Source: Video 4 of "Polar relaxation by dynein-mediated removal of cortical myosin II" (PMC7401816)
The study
The authors film non-muscle myosin II in dividing one-cell-stage C. elegans embryos and test how astral microtubules, the motor dynein and spindle position affect myosin at the cell cortex and in the cytoplasm, and cleavage furrow formation.

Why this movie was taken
It is one of the dynein tests. The embryo was depleted by RNAi of DHC-1, the cytoplasmic dynein heavy chain, and filmed in anaphase. The only marker is NMY-2::GFP (non-muscle myosin II tagged at its own gene), shown in greyscale, bright where myosin is concentrated. Single panel, spinning disk confocal, embryo midplane (five z-slices 0.5 µm apart), embryo held on coverglass without flattening. One frame every 0.72 s; the printed clock runs from 0.0 to 59.8 s (whether 0 is anaphase onset is not stated). Scale bar 10 µm. The related figure marks a polar body with an asterisk; this file carries no such mark.

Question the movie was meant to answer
With dynein depleted, how does myosin II behave at the cortex and in the cytoplasm during anaphase, and do any cytoplasmic particles move, and in what direction?

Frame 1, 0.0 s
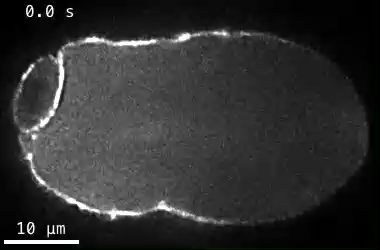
The one-cell *C. elegans* embryo is preparing to cut itself in two, and NMY-2::GFP reports where its motor for cortical contraction sits. Myosin II filaments pull on actin beneath the membrane. Normally, in anaphase, signals from the spindle midzone and asters activate RhoA at the equator, building a contractile ring, while asters help keep the poles low in myosin. Dynein walks toward microtubule minus ends, at the centrosomes, and also pulls on asters from the cortex. Depleting DHC-1 therefore tests whether dynein carries cortical myosin inward, but it also leaves a collapsed spindle close to the posterior pole in other embryos [PMC9799973], so any cortical effect could be indirect. The spindle is unlabelled here.

At 0 s myosin is strongly polarised: it lines the anterior cortex in a nearly continuous, patchy layer and fades to a faint rim around the posterior. The anterior pole has not been cleared. Shallow indentations with myosin foci on both flanks suggest local contraction, but no deep furrow has formed. The compartment at the anterior end is probably a polar body, unusually large, perhaps because dynein loss disturbed meiosis; its myosin-rich boundary may combine both cell surfaces. Diffuse cytoplasmic myosin is more than twice as bright anteriorly as posteriorly. A soft patch a few micrometres wide sits just inside the posterior pole, possibly the displaced spindle, and a fainter one lies level with the indentations. Any specks are too dim to call particles with confidence.

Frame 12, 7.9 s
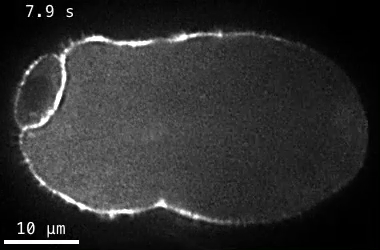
The embryo's cortex is already contracting and flowing. On both flanks, faint myosin foci behind the indentations drift anteriorly at roughly 5–7 µm/min, carrying cortex from the myosin-poor posterior toward the folds. The deeper indentation's tip stays level along the long axis but sinks about 0.4 µm, so ingression has begun slowly there; the other fold does not deepen. The anterior cortex keeps its myosin, with no sign of polar clearing. Loss of dynein-driven removal would predict this, but 8 s is short, and a displaced spindle could also leave the pole uncleared.

Beside the polar body, two myosin foci just below it fade, while a beaded rim becomes clearer along the outer surface and cytoplasm fills the small wedge behind it. This probably reflects a small bleb: membrane bulges away, the old cortex disassembles and actomyosin rebuilds beneath the new surface. On the other side of the polar body, the cortex becomes more beaded and bears short spikes, perhaps actin-rich protrusions.

The soft patches at the posterior pole and near the folds persist. One dim speck hovers about 3 µm behind the polar-body interface and another holds its place in mid-cytoplasm; neither travels inward.

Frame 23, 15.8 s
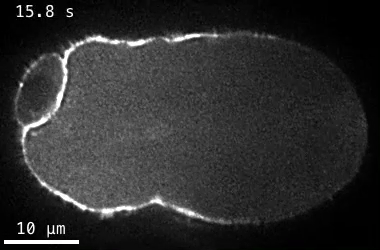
The cortex keeps flowing toward the anterior and now drags the fold with it. On the side away from the polar body, the indentation's tip and a myosin-rich patch ahead of it shift anteriorly by roughly 0.5–1 µm, while the embryo's ends barely move. Behind the fold, myosin foci on the posterior cortex travel faster, at about 10 µm/min on this side and 5–7 µm/min on the other, so cortex is delivered to the fold faster than the fold moves and should be compressed there. The tip sinks a further 0.4 µm. The opposite flank develops sharper kinks between its myosin patches, consistent with local contraction. The anterior-to-posterior difference in myosin tension probably drives both flow and folding.

Beside the polar body, the beaded rim fuses into a brighter, continuous layer and moves slightly inward. This strengthens the bleb interpretation: actomyosin has rebuilt and is retracting the bulge. A faint fragment inside is probably leftover old cortex rather than inward-travelling cargo.

The anterior pole therefore accumulates myosin locally instead of clearing. The soft patch near the folds remains and the posterior one begins to dim. No cytoplasmic particle moves inward, as expected if dynein carries myosin, though failure to see particles is not proof.

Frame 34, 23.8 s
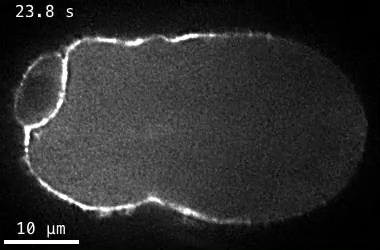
The anterior cortex keeps flowing forward while it contracts. On the flank away from the polar body, the indentation's tip moves about 0.6 µm further anteriorly and 0.3–0.4 µm deeper, roughly 4–5 µm/min along the axis, close to the 4.5 µm/min peak reported for cortical flow in dividing control embryos [PMC7546906]. Posterior cortex on both flanks follows at about 4–8 µm/min. The myosin behind the tip condenses into a brighter focus, so contraction probably concentrates filaments where incoming cortex slows. Ingression remains slow and one-sided: the opposite flank only arches outward more between two patches, a small bulge where the cortex carries less myosin.

Beside the polar body, the rebuilt rim draws inward by about 0.4–0.5 µm, straightens and thickens into beads, as a retracting bleb would. The fragment behind it brightens slightly but holds its place, which fits leftover cortex or a membrane fold better than transported cargo.

Myosin therefore still builds up beside the polar body rather than clearing. The soft patch near the folds keeps its contrast, whereas the one at the posterior pole fades; if that patch marks the spindle, its myosin is dispersing as it does over the spindle in control anaphase. Dim specks behind the polar body linger within about 1.5 µm and make no directed inward move.

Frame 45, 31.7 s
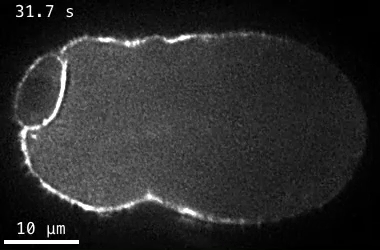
The anterior cortex still contracts, but it now yields at weak points around the polar body. The indentation's tip moves about 0.2–0.4 µm further anteriorly and 0.3 µm deeper, slower than before. The myosin focus behind it stays put, while posterior cortex on both flanks keeps arriving at roughly 3–6 µm/min, so the flow is converging on this region rather than sweeping past it. On the opposite flank, the posterior end of the myosin patch fades and its kinks barely move; ingression remains one-sided.

Below the polar body, the rim reverses its retraction and bows outward by roughly half a micron. At the other edge of the polar body, the shoulder loses myosin and pushes outward over the polar body's margin. Contraction elsewhere probably raises cytoplasmic pressure, which pushes out thinly reinforced cortex. The embryo–polar body interface instead fuses from beads into a smooth, bright band.

The fragment behind the rim condenses into a sharper spot but does not travel inward. The soft patch at the posterior pole has all but vanished; the one near the folds persists. I see no moving cytoplasmic particles, and the anterior flanks keep their myosin; the shoulder's local loss looks more like blebbing than broad polar clearing.

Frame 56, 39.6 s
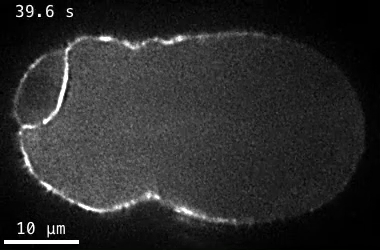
The anterior cortex now starts folding on both flanks. Beside the polar body's shoulder, the opposite flank's indentation deepens by about 0.4 µm and its tip shifts slightly posteriorly, while the myosin patch behind it moves anteriorly. Farther back, posterior cortex on both flanks continues to flow anteriorly at about 5–8 µm/min, whereas cortex ahead of the folds hardly moves. Flow therefore ends at the folds instead of continuing to the pole, as expected if contraction there draws cortex in. The larger indentation nearly stalls and its tip broadens, so neither fold behaves like a rapidly closing furrow.

The shoulder bulge retracts within about 3 s. The polar body then swells into the vacated corner behind a thin, myosin-poor edge, lengthening their shared bright interface. Across the polar body, the embryo's rim creeps outward by about 0.3–0.4 µm and loses myosin at its corner, probably as pressure stretches weak cortex.

The fragment behind that rim blurs and disperses in place, supporting disassembly of leftover cortex after blebbing, though drift out of focus is possible. It does not travel inward, and I can track no cytoplasmic particles. The anterior cortex still lacks broad clearing.

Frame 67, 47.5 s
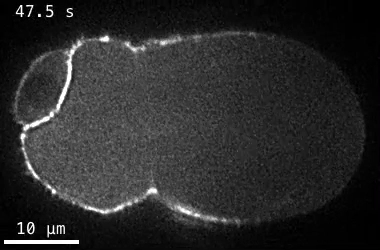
Cytokinetic contraction is becoming two-sided, fed by faster flow. On the deeper side, posterior cortex now streams anteriorly at about 10 µm/min or more and piles into the myosin patch just behind the fold, which grows brighter; on the other side it moves at about 6 µm/min. The deeper indentation resumes ingression, advancing about 0.6 µm as its broad tip sharpens into a compact myosin focus and the anterior flank straightens. The opposing tip deepens by about 0.4 µm. Behind it the kinked cortex flattens into a slope, its myosin patches thinning and shifting anteriorly, probably drawn into the fold. The two tips lie within about 2 µm of each other along the axis, well anterior of mid-embryo, suggesting a single displaced furrow. In other DHC-1-depleted embryos centrosomes close to the posterior cortex accompany stronger loss of the RhoA activator ECT-2 there [PMC9799973], which could bias the furrow this way.

Around the polar body, myosin fills the gap in the shared interface by about 43 s, and beads rebuild along the shoulder. Both adjacent embryo corners draw inward by roughly 0.3–0.8 µm, reversing the earlier stretching, so myosin returns there.

From about 44 s, a faint streak extends inward from the deeper furrow tip. It stays attached, so it is more likely membrane or cortex slightly out of plane than transported particles; I can track none elsewhere.

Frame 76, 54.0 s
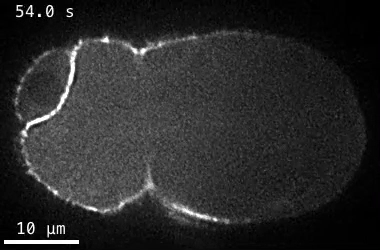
The embryo is now committing to one displaced furrow. Posterior cortex on the deeper side streams into it at about 11–12 µm/min, brightening the myosin patch just behind the fold, while the opposite flank's patches thin out. On the deeper side, the fold's base advances about 0.8 µm while the streak ahead of it brightens steadily and lengthens to roughly 3 µm. Myosin at the base softens as the streak grows, so this is probably the two apposed cortical surfaces of an ingressing furrow, captured partly within the z-slices, and not particles leaving the cortex. The opposite tip condenses into a compact V, deepens by about 0.3 µm and shifts posteriorly, bringing the two sides closer to alignment, as a shared contractile band would.

Beside the polar body, the anterior rim turns dim and ragged from about 50 s while barely moving, losing the myosin it had regained. Local disassembly is likely; partial late clearing is possible, since the nearby anterior flank is thinning too, by more than the cytoplasm dims. The polar-body interface stays myosin-rich. No discrete particles leave the fading rim, so its myosin probably disperses as diffuse protein.

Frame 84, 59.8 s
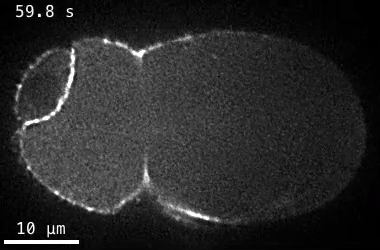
The embryo is driving one displaced furrow inward from both sides. On the deeper side, the streak brightens and its tip advances about 1 µm, while its base gains only about 0.3 µm and drifts anteriorly. The opposite V deepens slightly, by 0.1–0.3 µm, and now trails a faint streak of its own. Posterior cortex still flows toward the furrow, at about 11 µm/min on the deeper side and 6–7 µm/min on the other, and myosin keeps piling up just behind the deeper fold. The two sides are better aligned, about 1 µm apart along the axis, which supports a shared contractile band drawing apposed membrane inward, though ingression remains lopsided.

Beside the polar body, the shoulder progressively loses myosin and bulges over its margin, as in the earlier bleb. The interface breaks into beads, and the dim rim on the other side yields outward by about 0.4 µm. The anterior flanks remain lined but thinner and more broken. Blebbing under pressure explains the losses at the corners; the wider thinning may be late clearing that does not need visible particles.

I can follow no particle inward from the cortex. A faint speck about 3 µm beneath the cortex, posterior to the V, stays within about 0.3 µm for some 4 s. That fits a dynein requirement but cannot prove it, since spindle defects may also contribute.

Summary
Myosin II contracts cortical actin, and spindle signals normally focus that contraction at the equator while helping clear the poles. Here, with DHC-1 depleted, myosin lines the anterior cortex at 0 s and only faintly marks the posterior. Throughout the movie, posterior cortex flows anteriorly on both flanks, at roughly 3–10 µm/min at first and about 11 µm/min on the deeper side by the end. One fold deepens slowly from the start and, from about 8 to 32 s, shifts anteriorly. Cortex beside the presumed polar body bulges, loses myosin and rebuilds it, probably through blebbing. From about 32 s the opposite flank folds too. By 47.5 s the two folds nearly face each other, and by 59.8 s they form one lopsided furrow just over a third of the way from the anterior end. A membrane-like streak leads the deeper side, about 7 µm inward of the original fold tip; the other side has ingressed much less. Anterior myosin becomes patchier and dimmer by the end, although the polar-body interface stays bright and a patch just behind the deeper furrow brightens as flow feeds it. Division is incomplete when the movie stops.

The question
Particles: none moves inward from the cortex. A few dim specks hover or hold still, the fragment beside the polar body disperses in place, and the furrow streak stays attached. In the study's control anaphase movie, the same search finds particles about three to four times brighter, some travelling 4–5 µm toward the spindle poles within 13–20 s, so comparable ones should have been seen here. The study's LIN-5-depleted embryo also lacks them. This supports a need for dynein, with LIN-5, in inward transport, while fainter particles could be missed.

Cortex: anterior myosin persists without broad clearing through 31.7 s, then thins by more than the roughly 17% dimming of the cytoplasm. The control and LIN-5-depleted movies also lose anterior myosin over a minute. With saturated displays and unmatched clocks, this single embryo cannot show that clearing is reduced, and thinning evidently does not require visible particles. Other DHC-1-depleted embryos have a collapsed spindle near the posterior and less of the RhoA activator ECT-2 there [PMC9799973]. That could explain the forward furrow without any role for myosin transport.

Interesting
1. Cytoplasmic myosin is about 2.5 times brighter anteriorly, against about 1.5 times in the control movie, and falls smoothly across the furrow plane without a step. Polarity may bias the soluble pool between daughters. I am sure of the difference, less of its cause. Compare PAR-depleted embryos, with an inert fluorescent protein to control for optical effects.

2. A soft patch at the posterior pole fades between about 8 and 32 s. Spindle-associated myosin fades similarly in a control embryo, so it may mark the displaced spindle. A second, fainter patch near the furrow outlasts it. I am fairly sure of the patches, unsure of their identity. Film tubulin and histone markers with NMY-2.

3. Cortex around the polar body repeatedly bulges as its myosin fades, then rebuilds. Pressure may exploit weak attachment there. I am fairly sure of the cycle, less of the mechanism. Film membrane and actin together, and soften the cortex or laser-cut it elsewhere to relieve pressure.

4. The presumed polar body is about 10 by 6 µm, unusually large, and shares a persistently myosin-rich interface with the embryo. Defective meiotic spindle positioning might enlarge it. Its size is clear; its identity and the origin of its myosin are uncertain. Film meiosis with histone and membrane markers, and remove DHC-1 only after meiosis using a temperature-sensitive allele.

